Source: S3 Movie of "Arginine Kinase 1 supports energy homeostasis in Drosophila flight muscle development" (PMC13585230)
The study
Argk1 is an enzyme that reversibly transfers phosphate between ATP and arginine. The authors deplete it by RNAi in fly muscles and examine flight muscle development, from the myoblasts of the larval wing disc to the adult muscle.

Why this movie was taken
It is the Argk1 knockdown recording (Mef2-GAL4 driving UAS-Argk1-RNAi JF02699 in muscle); a separate movie shows the control (Luciferase RNAi). A living pupa, 48 h after puparium formation, was filmed at 25°C through a small window cut in the pupal case over the dorsal thorax. Dorsal view, anterior to the top. Single panel, one confocal plane, shown in greyscale; the signal is rhea-YPet, which labels muscle attachment sites. Frames are 0.4 s apart; the printed clock (read as min:s) runs from 00:00 to 02:39, apparently an excerpt of a 15 min recording. Playback is 20 frames per second. No scale bar is visible in the frames supplied.

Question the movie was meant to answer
What movement, if any, do the developing flight muscles with reduced Argk1 show at this stage, judged from their attachment sites, and how often?

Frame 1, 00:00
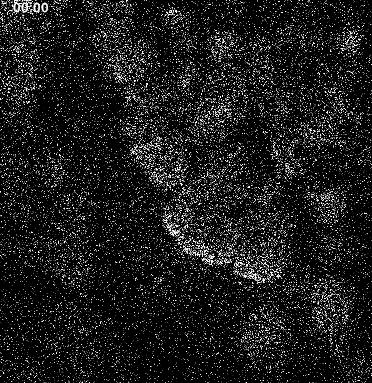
The indirect flight muscles are being followed through their anchors. At each fibre end, integrins bind extracellular matrix shared with a tendon cell of the thoracic epidermis, and talin, the product of rhea, links those integrins to the fibre's actin. When a fibre shortens it pulls on this junction, so talin-YPet can act as a position marker for contraction.

Other work with the same marker shows that flight muscles twitch spontaneously from 30 h after puparium formation, twitch most strongly and often at 48 h, and have stopped by 72 h [PMC6005683]. These early twitches probably depend on calcium release rather than on stretch activation. Argk1 stores high-energy phosphate as phosphoarginine and returns it to ADP, buffering ATP where myosin and calcium pumps consume it. Its depletion could therefore alter how often or how strongly fibres twitch, or act indirectly through faulty myofibril assembly.

In this knockdown pupa, talin is concentrated along a curved, stepped border, with fainter rounded patches anterior to it and a dark region behind. In the control recording a similar border is pulled posteriorly at each twitch, so the fibres probably lie in the dark posterior region and the border marks their anterior ends. Attachments have therefore probably formed despite the RNAi. One frame cannot show rest or contraction, but a fibre shortening here should draw the border posteriorly, along the fibre.

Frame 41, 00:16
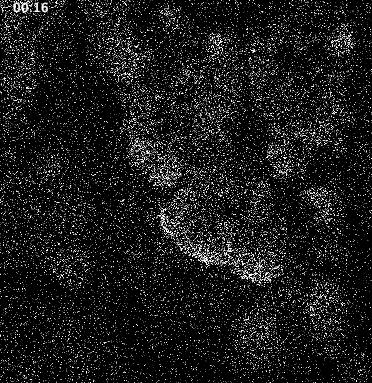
The flight muscles are quiet for about the first 15 s: the talin-marked attachments hold their positions within the noise, so no fibre is visibly shortening. At 00:16 the whole field jerks sideways. The opposite patches move toward the border's bend, while the border, including its posterior tip, moves outward in the same direction. The shift is small, about a twentieth to a tenth of the width of the rounded patches, and is larger among the opposite and most anterior patches than along the border. The blunt patch also slips slightly forward, opening the cleft behind it.

Because every part moves the same way, but by different amounts, this is tissue being tugged from one side rather than a pure shift of the pupa or the stage. A contraction elsewhere in the thorax could do this. It is not the posterior pull expected if the fibres anchored at this border had shortened, since the tip does not move along the fibre axis. If it is a twitch, it is therefore probably one felt at a distance, and a single event says nothing about frequency.

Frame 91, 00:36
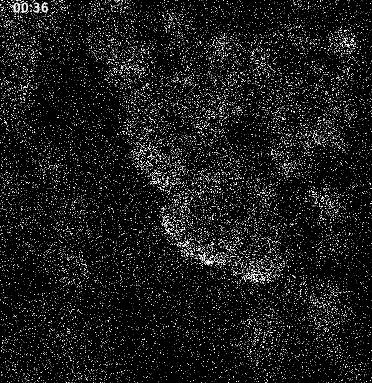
The tissue recoils quickly from the movement at 00:16: less than half of the sideways displacement remains after 0.4 s, and the attachments are back in place within about 1 s. Such a rapid, elastic return fits a brief tug followed by relaxation, and rules out lasting tilt or focus drift as the cause of the jerk. The attachments have held.

From then to 00:36 the flight muscles are quiet. The talin border and the patches across from its bend keep their positions; the apparent opening and closing of the cleft near 00:29 involves no measurable displacement and is noise. There is still only one event, so no interval can be given. Because it ran across the fibres rather than along them, it shows that something in the thorax can contract, but not that the knockdown fibres anchored at this border did. The quiet alone is no sign of energy shortage.

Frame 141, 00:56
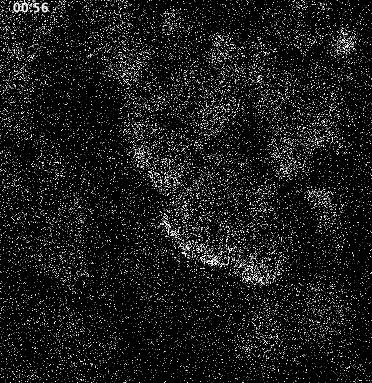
The flight muscles show one weak movement in these 20 s. Near 00:47 the attachments shift sideways together, in the same direction as at 00:16 but only about half as far, and return within about 1 s. For the rest of the interval the talin border, the blunt patch and the patches across from the bend stay at rest, and nothing moves along the fibre axis.

The matching direction and quick recoil suggest the same source as before, pulling less strongly about 31 s later. A contraction elsewhere in the thorax, transmitted through the tissue, remains the simplest guess. Two events give one interval but no rhythm. The fibres anchored here still show no shortening of their own, and neither the weaker pull nor the pause can be blamed on Argk1 loss or ATP shortage from this movie alone.

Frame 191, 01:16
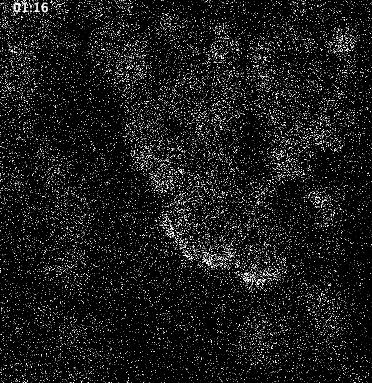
The tissue around the flight muscle attachments is tugged again at 01:11 to 01:12, about 25 s after the weak movement near 00:47. The talin border, its posterior tip and the patches across from the bend all shift sideways in the same direction as before, with nearly the force of the first event. The displacement lasts about 0.8 s and is gone about a second after it began. The fluctuations in patch outline near 01:06 and 01:16 are not accompanied by displacement, so they are noise rather than pulls.

Three events with one direction and one rapid recoil point to a repeated source, at unequal intervals of about 31 s and 25 s. The tip again does not move along the fibre axis, as it should if the fibres anchored at this border were shortening. In the control, fibres at this stage draw their border posteriorly by nearly the width of a rounded patch, so a pull of that size would not be missed here. These knockdown fibres therefore look silent, or too weak to show, while something nearby contracts.

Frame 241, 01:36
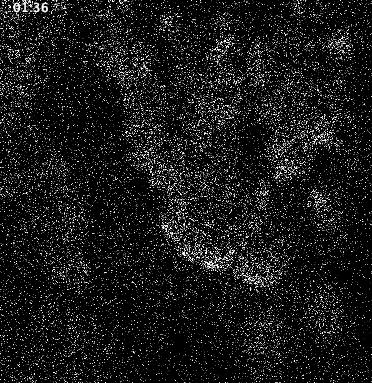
The flight muscles stay at rest throughout these 20 s. The talin border, its posterior tip and the patches across from the bend make no quick shift in any direction; the slanting band and dark space that come and go near 01:16 to 01:22 are noise in faint signal, since the firmer anchors do not move with them.

The last tug, at 01:11 to 01:12, is thus followed by a quiet spell of more than 20 s, with no clustering of pulls after it. This fits a source that acts briefly and then rests, like the earlier gaps of 25 to 31 s. The anchors have not come loose, although the border is creeping slowly posteriorly. That drift is steady rather than jerky, so slow tissue or focus movement explains it better than contraction. Rest by itself does not reveal an energy deficit, because muscle with normal Argk1 also rests between twitches.

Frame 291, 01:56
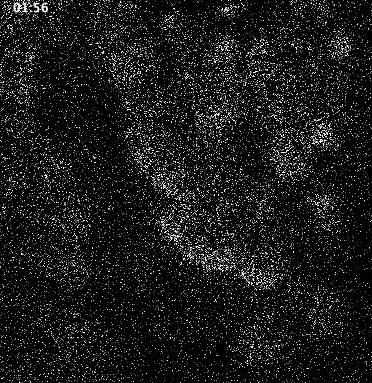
The flight muscle attachments make one weak sideways movement near 01:43, about 32 s after the tug at 01:11 to 01:12. All the talin-marked structures shift together in the same direction as before, about half as far as in the stronger events, and are back within about a second. Otherwise the border and the patches across from its bend are quiet to 01:56, and the softer patch outlines near the end come without displacement.

Strong and weak pulls have so far alternated, at intervals of about 25 to 32 s, so the source may be loosely periodic with varying strength, but four events are few. The border still does not jump along the fibre axis. This supports a contraction elsewhere that tugs the tissue, rather than shortening of the fibres anchored here. The attachments have not detached, although the border has crept a little farther posteriorly, probably by slow tissue or focus drift.

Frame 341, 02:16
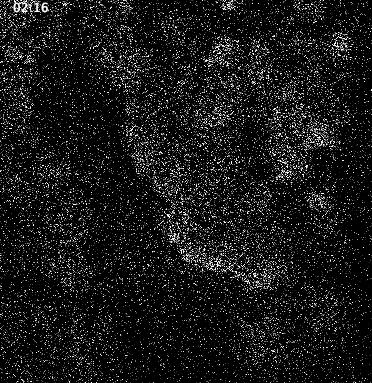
The flight muscles are quiet throughout these 20 s, so the spell of rest since the weak movement near 01:43 now exceeds half a minute. The talin border, its posterior tip and the patches across from the bend make no quick shift in any direction; the fading of the faint middle patch near 02:06 comes without displacement and is within the noise.

The gap is slightly longer than the earlier ones of about 25 to 32 s, so the sideways tugs are not strictly regular. Slow change continues underneath: the border keeps creeping posteriorly, and the patches behind it have dimmed while those across from the bend have not. Uniform bleaching would dim them all, so slow focus or tissue drift is the likelier cause. The fibres anchored here have still shown no pull of their own, but whether lost phosphate buffering, altered calcium handling or poor myofibril assembly would explain that cannot be told from quiet frames.

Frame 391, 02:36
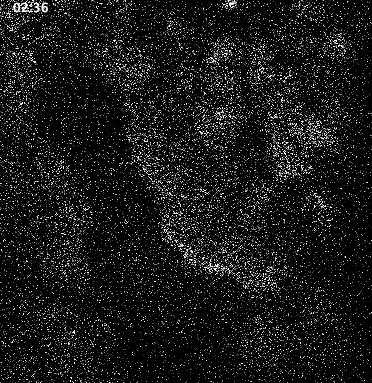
The tissue around the flight muscle attachments is tugged strongly once more at 02:23, about 40 s after the weak movement near 01:43. The talin border and the patches across from its bend shift sideways together, starting about 0.4 s before the peak and ending within a second after it, in the same direction and by about the same amount as at 00:16. The thin band and smoother step seen from 02:29 to 02:36 involve no coherent displacement, so they are noise or slow focus change rather than another pull or remodelling.

Five events have now occurred in just over two and a half minutes, three stronger and two weaker, at gaps of about 25 to 40 s. Every one runs across the fibre axis and none draws the border posteriorly. The tissue is therefore still being pulled at intervals, probably by contraction elsewhere in the thorax, but the fibres anchored at this border show no clear shortening. Their attachments remain in place apart from the slow posterior creep.

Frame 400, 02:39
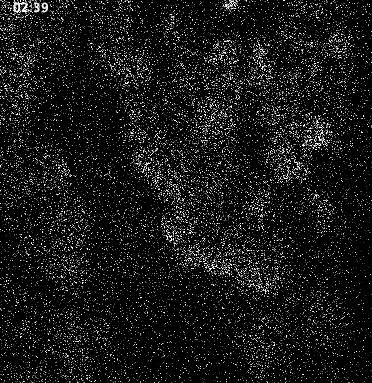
The flight muscles end the excerpt at rest. Over these last 3 s the talin border and the patches across from its bend make no quick, coordinated shift, and the step in the border looking more notched again is within the noise.

The count stays at five brief sideways tugs, three stronger and two weaker, and no visible pull along the fibres. The anchors have not detached, but the border ends about a quarter of a rounded patch's width farther posterior than it began, having crept there smoothly. The control recording shows what is absent: over the same time its border is drawn posteriorly in four double twitches. The fibres at this border may thus be contracting very weakly or not at all under Argk1 RNAi, but one pupa and one plane cannot show whether lost phosphate buffering, altered calcium handling or faulty myofibril assembly is responsible.

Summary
Developing flight muscles pull on tendon cells of the epidermis through integrins, which talin (rhea-YPet) couples to actin, so displaced talin reports contraction. In this Argk1-depleted pupa, talin already marks a curved, stepped border at 00:00, probably the anterior fibre ends, so attachments had formed. The tissue then makes five brief movements: stronger ones at 00:16, 01:11 to 01:12 and 02:23, and weaker ones, about half as large, near 00:47 and 01:43. In each, the whole field shifts sideways in the same direction and recoils within about a second. The border never jumps along the fibre axis. The shift is uneven, roughly twice as large in the most anterior patches on the side across from the bend as along the border, so the tissue is probably tugged by contraction elsewhere in the thorax.

Between events the attachments are quiet. No attachment visibly detached, but the border crept smoothly posteriorly by about a quarter of a rounded patch's width; slow tissue or focus drift is likelier than damage.

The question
Largely answered for this pupa. The attachments show five small sideways movements in 2 min 39 s, 25 to 40 s apart, or about two per minute. None has the direction expected of the fibres anchored at this border. In the control recording (S2 Movie) of the same length, the border is drawn posteriorly by most of a rounded patch's width in four double twitches, near 00:02, 00:49, 01:37 and 02:22, about 47 s apart, each with a weaker second pull 2.4 to 3.2 s after the first. The knockdown shows no such double twitches, and any movement along its fibres is less than about a twentieth of the control's. Published counts of flight muscle twitches exclude general movement of the thorax [PMC6005683]; by that rule this border may show none. Argk1-depleted fibres here therefore probably contract far more weakly or not at all, but not all movement is lost. There is one pupa per genotype, in one plane and perhaps not on equivalent fibres, so this is a strong contrast rather than a measured rate. It does not tell ATP buffering from calcium handling or myofibril assembly.

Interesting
1. Missing double twitch. Normal flight muscles at 48 h make single and double twitches, and fibres lacking the flight muscle selector gene salm twitch less often and only singly [PMC6005683]. Losing the second pull here could mean incomplete fibre maturation, or ATP not restored in time for another contraction. Moderate confidence in the contrast, low in its cause. Test: image GCaMP with talin in several knockdown and control pupae, to see whether calcium still rises twice when the fibres do not shorten.

2. A source outside the border. Five tugs in one direction, alternating strong and weak, suggest one contracting structure, perhaps another muscle, on the side toward which the tissue moves or pushing from the other. Moderate confidence in the shared direction, low in the source and in the alternation. Test: widen the field to the whole thorax with labelled muscles and fast z-stacks.

3. Slow redistribution of talin signal. Patches behind the border lose about a quarter of their signal while those across from the bend do not fade. Uniform bleaching would not do this; tissue or focus drift probably explains it, and talin recruitment under load is a remote alternative. Low confidence in any biological cause. Test: z-stacks with a second, stable membrane marker, and FRAP of talin.

